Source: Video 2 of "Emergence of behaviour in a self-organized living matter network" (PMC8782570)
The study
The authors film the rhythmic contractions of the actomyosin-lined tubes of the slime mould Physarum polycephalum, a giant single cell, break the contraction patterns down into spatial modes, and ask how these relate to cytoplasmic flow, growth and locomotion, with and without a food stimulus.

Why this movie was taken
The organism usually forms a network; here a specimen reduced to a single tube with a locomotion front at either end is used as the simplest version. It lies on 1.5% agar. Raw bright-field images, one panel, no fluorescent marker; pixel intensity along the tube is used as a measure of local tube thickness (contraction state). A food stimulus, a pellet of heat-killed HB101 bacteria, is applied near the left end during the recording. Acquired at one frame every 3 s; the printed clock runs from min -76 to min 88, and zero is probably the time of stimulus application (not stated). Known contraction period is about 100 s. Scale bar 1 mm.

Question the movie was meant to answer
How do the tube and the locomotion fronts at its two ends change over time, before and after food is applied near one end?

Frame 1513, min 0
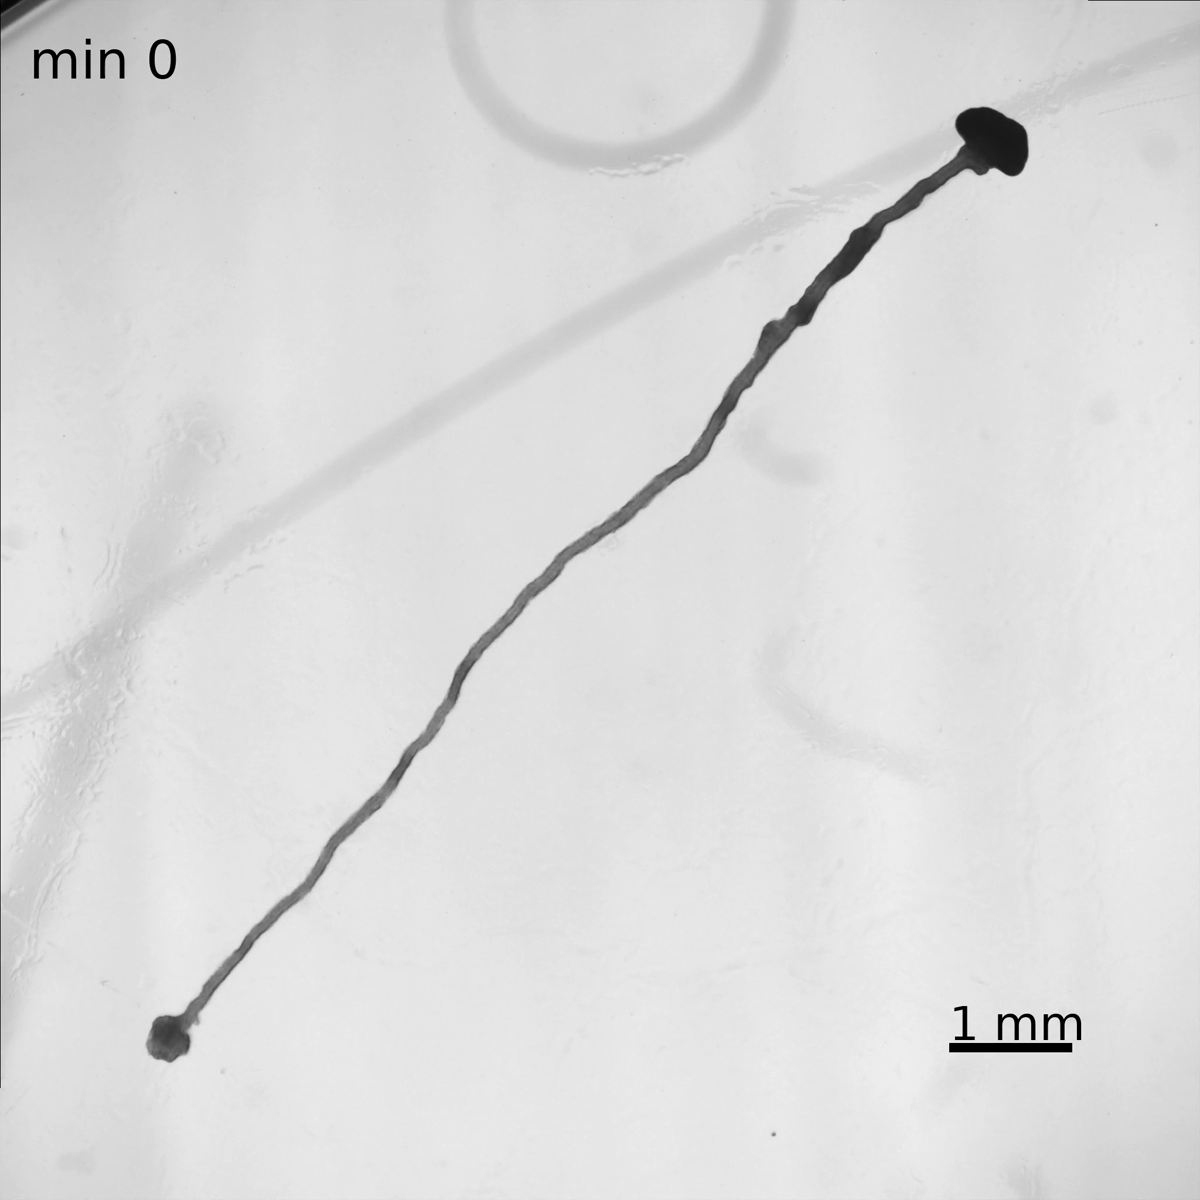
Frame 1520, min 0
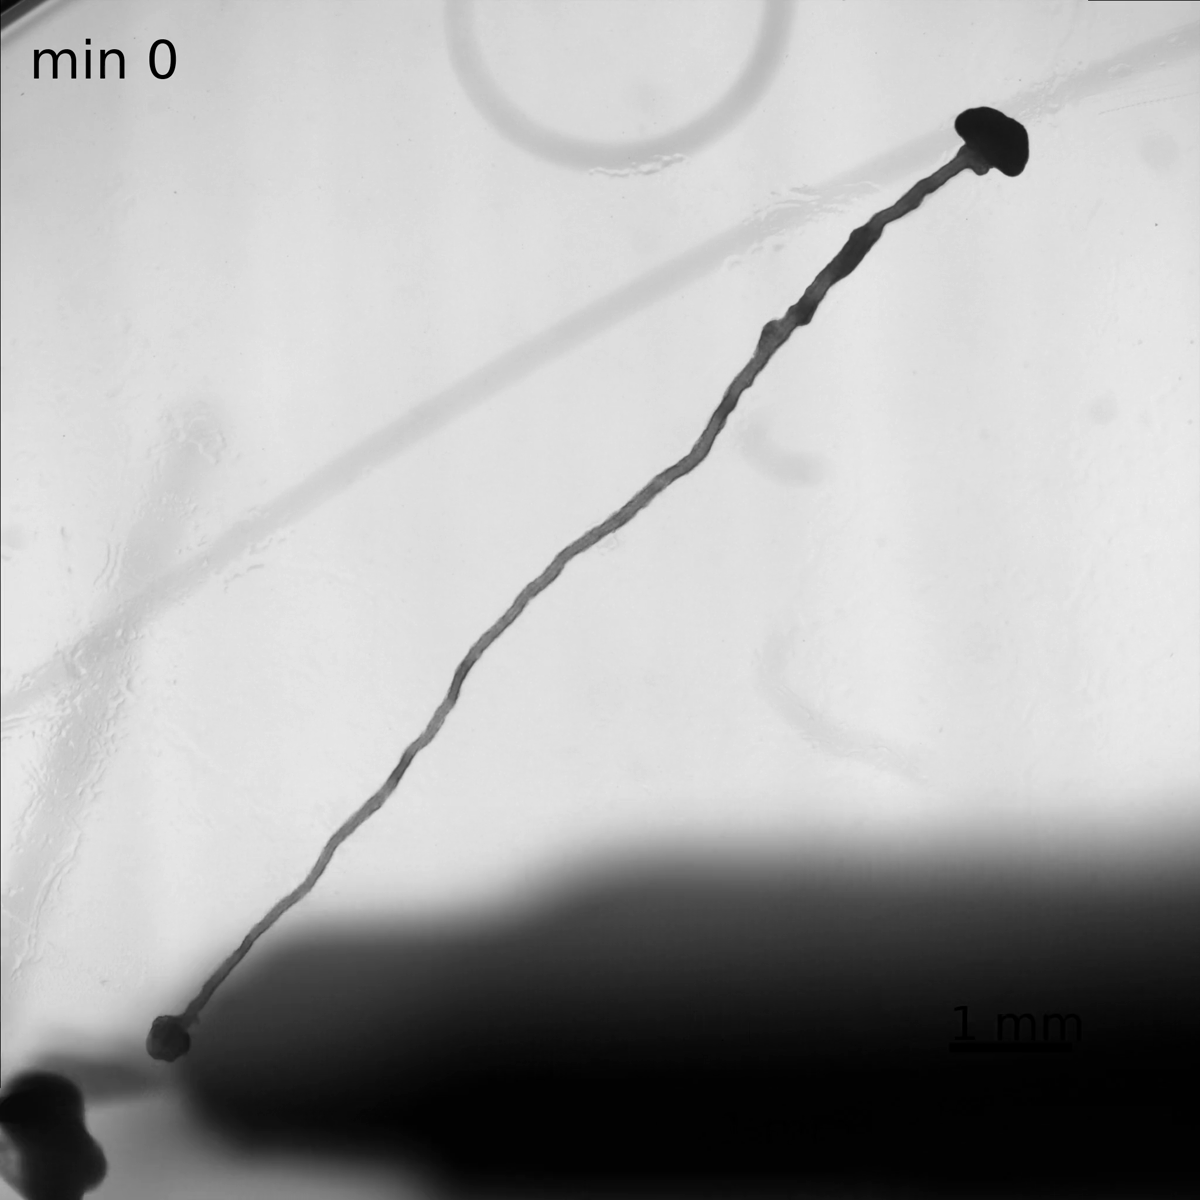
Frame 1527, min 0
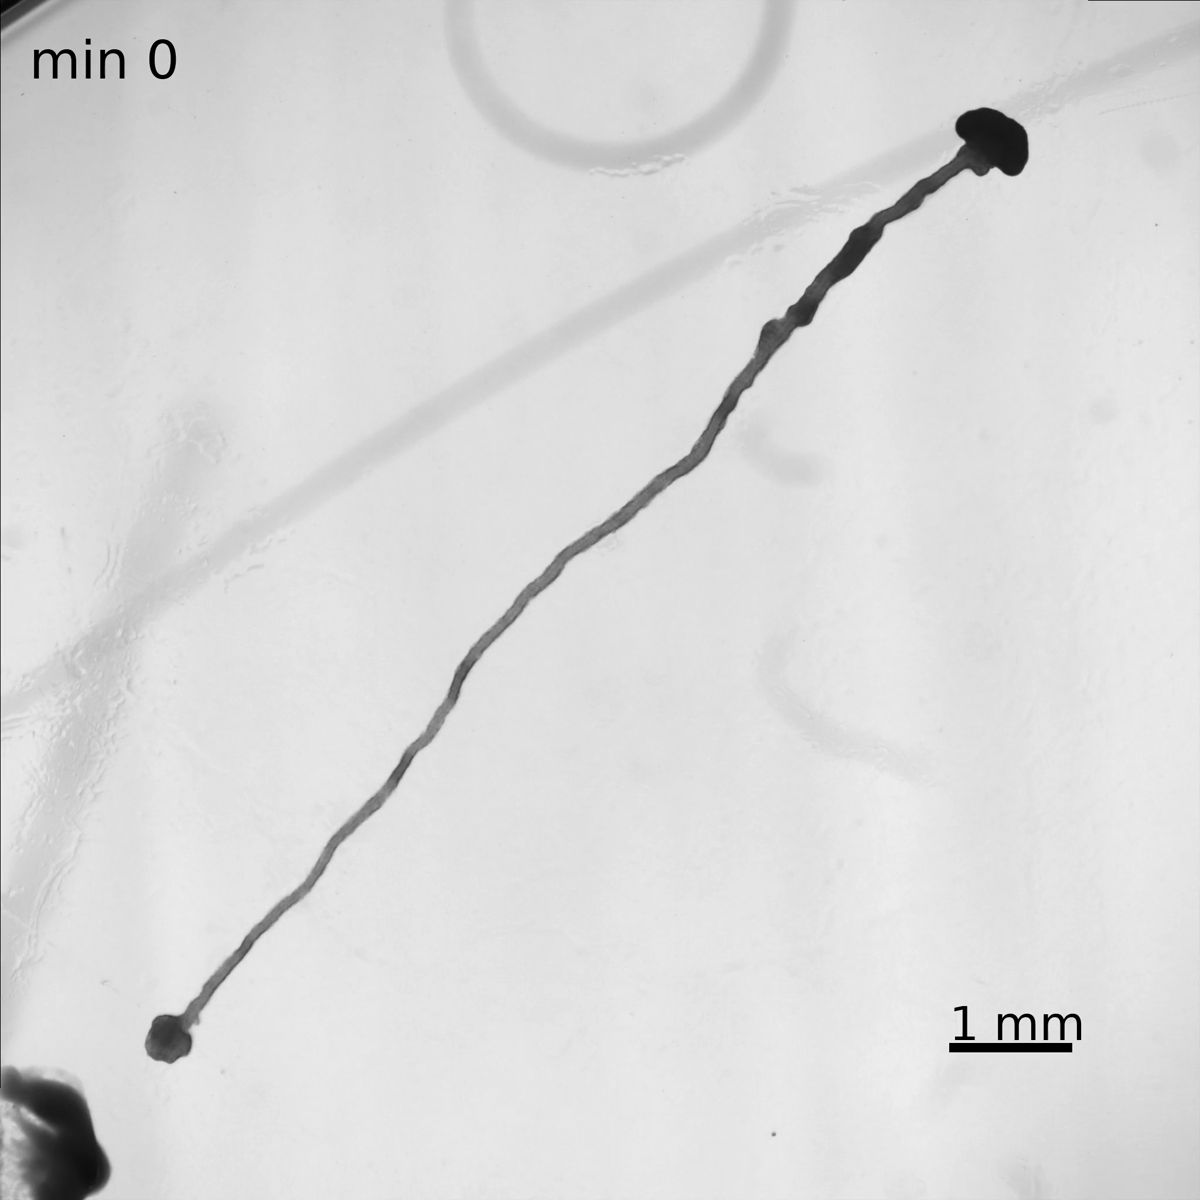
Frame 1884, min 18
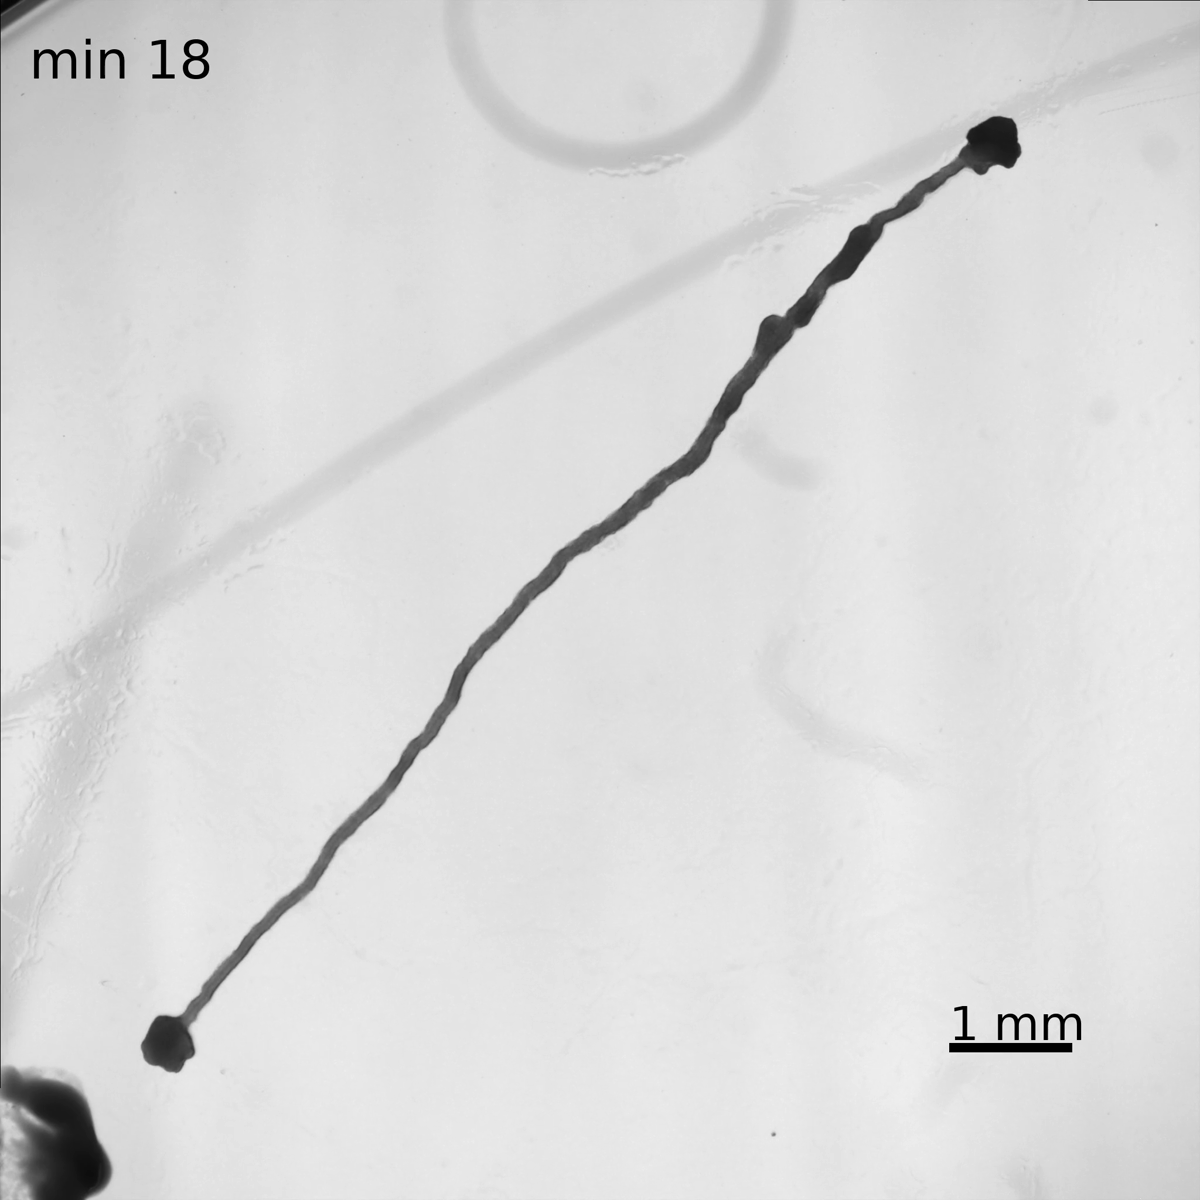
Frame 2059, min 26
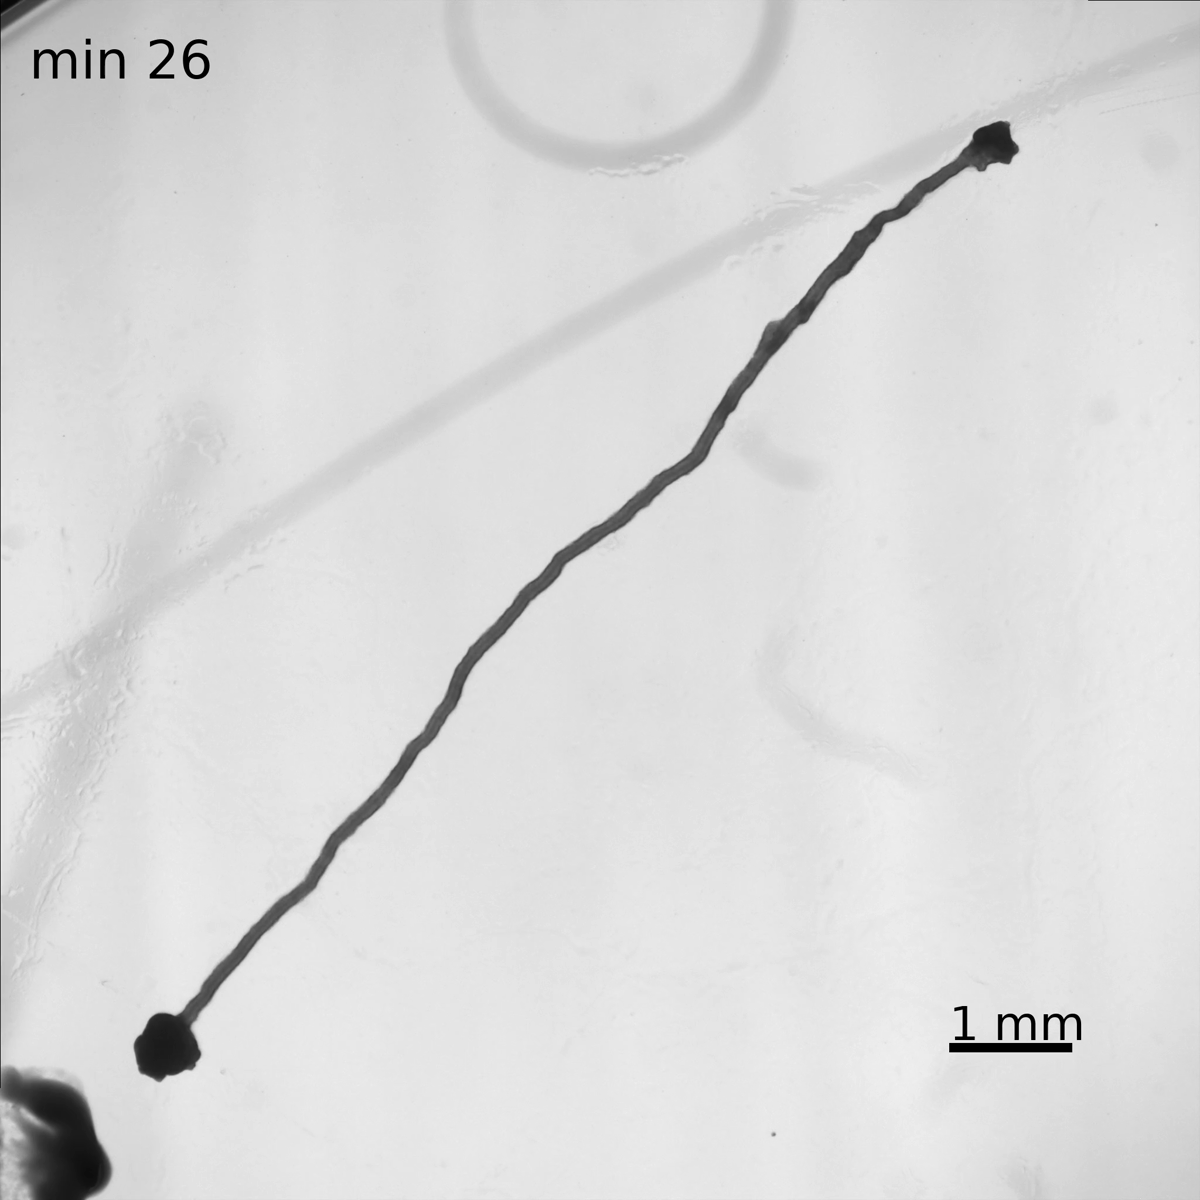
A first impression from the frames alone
Contractions weaken along the whole tube just before the wave reverses toward the food. Seen in the frame series behind the earlier notes: around min 12 to 16 the width swings fall to between a quarter and a half of their size at feeding, and the two halves lose their shared timing. By about min 18 the rhythm returns with the right-hand stretch leading; at min -11 the left half led. Inference: the cell may have to pass through a low-amplitude state to exchange one dominant contraction mode for another, as coupled oscillators can do when two patterns compete. Two opposed waves of similar strength could also cancel in places, which would look like a lull without any loss of contractile activity. One event in one cell cannot separate these.

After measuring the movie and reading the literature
Slime mould tube quiets before one wave reversal
In one slime mould tube, squeezing weakened about 12 to 19 minutes after food was placed at one end and came back with the wave running toward the food, but 5 of the 9 direction changes seen in the same recording happened without such a quiet spell.

The main test of the reader's idea came out against it as a rule. If a cell had to fall quiet before exchanging one contraction wave for another, every reversal should sit in a lull. By optical density, 4 of 9 sustained reversals in this movie do (two share one early lull) and 5 of 9 do not, running at 0.93-1.19 of median strength. A chance-alignment test gives p = 0.051 for optical density, 0.023 for width and 0.38 for centre darkness, so even a loose link is uncertain.

The lull after feeding is itself real, as 1 event in 1 cell. Optical-density swings fall to 0.23-0.47 of their pre-feeding size at min 14-16 and recover by min 22-28; unfiltered traces agree. Width falls less, to 0.33-0.83, and hardly at all in the middle of the tube. In optical density the halves lose shared timing at min 16 (coherence 0.35), and the right stretch then leads, where the left led at min -10. The reversal is scored in optical density and centre darkness but not in width.

Weakening or cancelling waves? By optical density no point in the 0.4-7.3 mm stretch keeps its earlier amplitude at min 14-16 (0.20-0.63), and the fade is already visible while the halves are in step. At min 42-48 the same measure finds a still middle with livelier ends, as cancellation should give. However, width keeps some points at full strength during the fed lull and its node pattern at min 42-48 is less clean. True weakening is favoured at about 65%; partial interference near min 16-18 remains possible.

Cause is untested. A similar lull precedes feeding (min -72 to -65) and another follows at min 60-63. The right cap was shrinking by min 4 and the left growing by min 8, before the wave turned.

The source paper plots this event. Figure 5-figure supplement 3 shows the first mode shrinking 12-17 min after the stimulus and the second growing afterwards; Figure 5E marks a many-mode state there, and the text calls such states seemingly necessary for transitions. What is left over is the map along the tube and the reversals without a lull. In 4 of those 5 the mode number stays at 6 or below; the fifth reaches 13. In the fed lull the mode number first rises because the two top modes collapse, and later because other modes grow too. The paper has one replicate and Video 1 cannot test this, so it remains a modest note on a known event.

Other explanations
(1) Two opposed waves cancelling: about 20%. The OD method finds a node pattern at min 42-48: left 1.02, middle 0.26-0.31, right end 0.74-1.21 of movie median, halves about 180 deg apart. That positive control is not clean in the other readouts: width gives 0.55, 0.24, 0.67, 0.74, 0.91, 1.04 and centre darkness shows no raised left end. Partial interference at min 16-18 is not excluded. (2) Many-mode transition state, as the source paper reads it: compatible with this event and about 60% as a description. Mean significant modes rise from 3.0 (min 3-8) to 13.7 (16-19); at min 12-16 the top two modes are at 0.39-0.47 of median while the rest is 0.65-0.83, not above its min 3-8 level (0.86); by min 16-19 the rest has risen to 1.09, so recruitment also contributes. (3) Thinner tube scaling the signal: under 10% as sole cause; amplitude/mean OD still falls. (4) Imaging or handling artefact: under 5%. (5) An obligatory lull for any reversal: under 5%, 5 of 9 against.

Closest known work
PMC8782570 (opened, source) is nearest: same event, plotted as mode coefficients and called a many-mode transition. Left over: the fall mapped along the tube, and the count of 5 of 9 reversals without a lull. PMC6688797 (opened in passages): one-dimensional microplasmodium model with time-periodic or irregular polarity switching; a model, no food, no lull in the passages read. PMC4057197 (opened in passages): droplet model giving standing, travelling, antiphase and irregular patterns; no stimulus-driven reversal in the passages read. PMC6478327 (opened in passages): onset of migration from an elasticity gradient; no wave reversal in the passages read. Takagi and Ueda 2008, on transitions of thickness oscillation patterns, is cited in PMC4057197, not opened and only a lead. Ten searches gave nothing closer in the open literature reached; nine calls are listed and one search was left unused.

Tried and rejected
Integer pixel width was too coarse; replaced by sub-pixel width and centre darkness. Circular-shift test on 13 raw crossings gave p = 0.015 but counted noise crossings inside a lull; on sustained reversals it is 0.051, 0.023 and 0.38 for the three readouts, so no firm link is claimed. In width, the min 16.1-18.5 lull has no scored reversal; in centre darkness, the min 18.5 reversal sits at 0.87, outside any lull, and only 1 of 5 reversals at threshold 0.65 (2 of 5 at 0.75) is in one. The narrow-band filter (90-180 s) scored two more reversals, at min 40 and 47. My first statement that lull and absent antinodes hold everywhere was narrowed to OD. Correlation of mode number with the remaining modes is weakly positive (+0.19) against -0.63 with the top two: mostly collapse, but not only. Dips at min 0 and min 80-88 were set aside (interpolated forceps frames, filter edge); the Video 1 spike near 100 min was not interpreted.

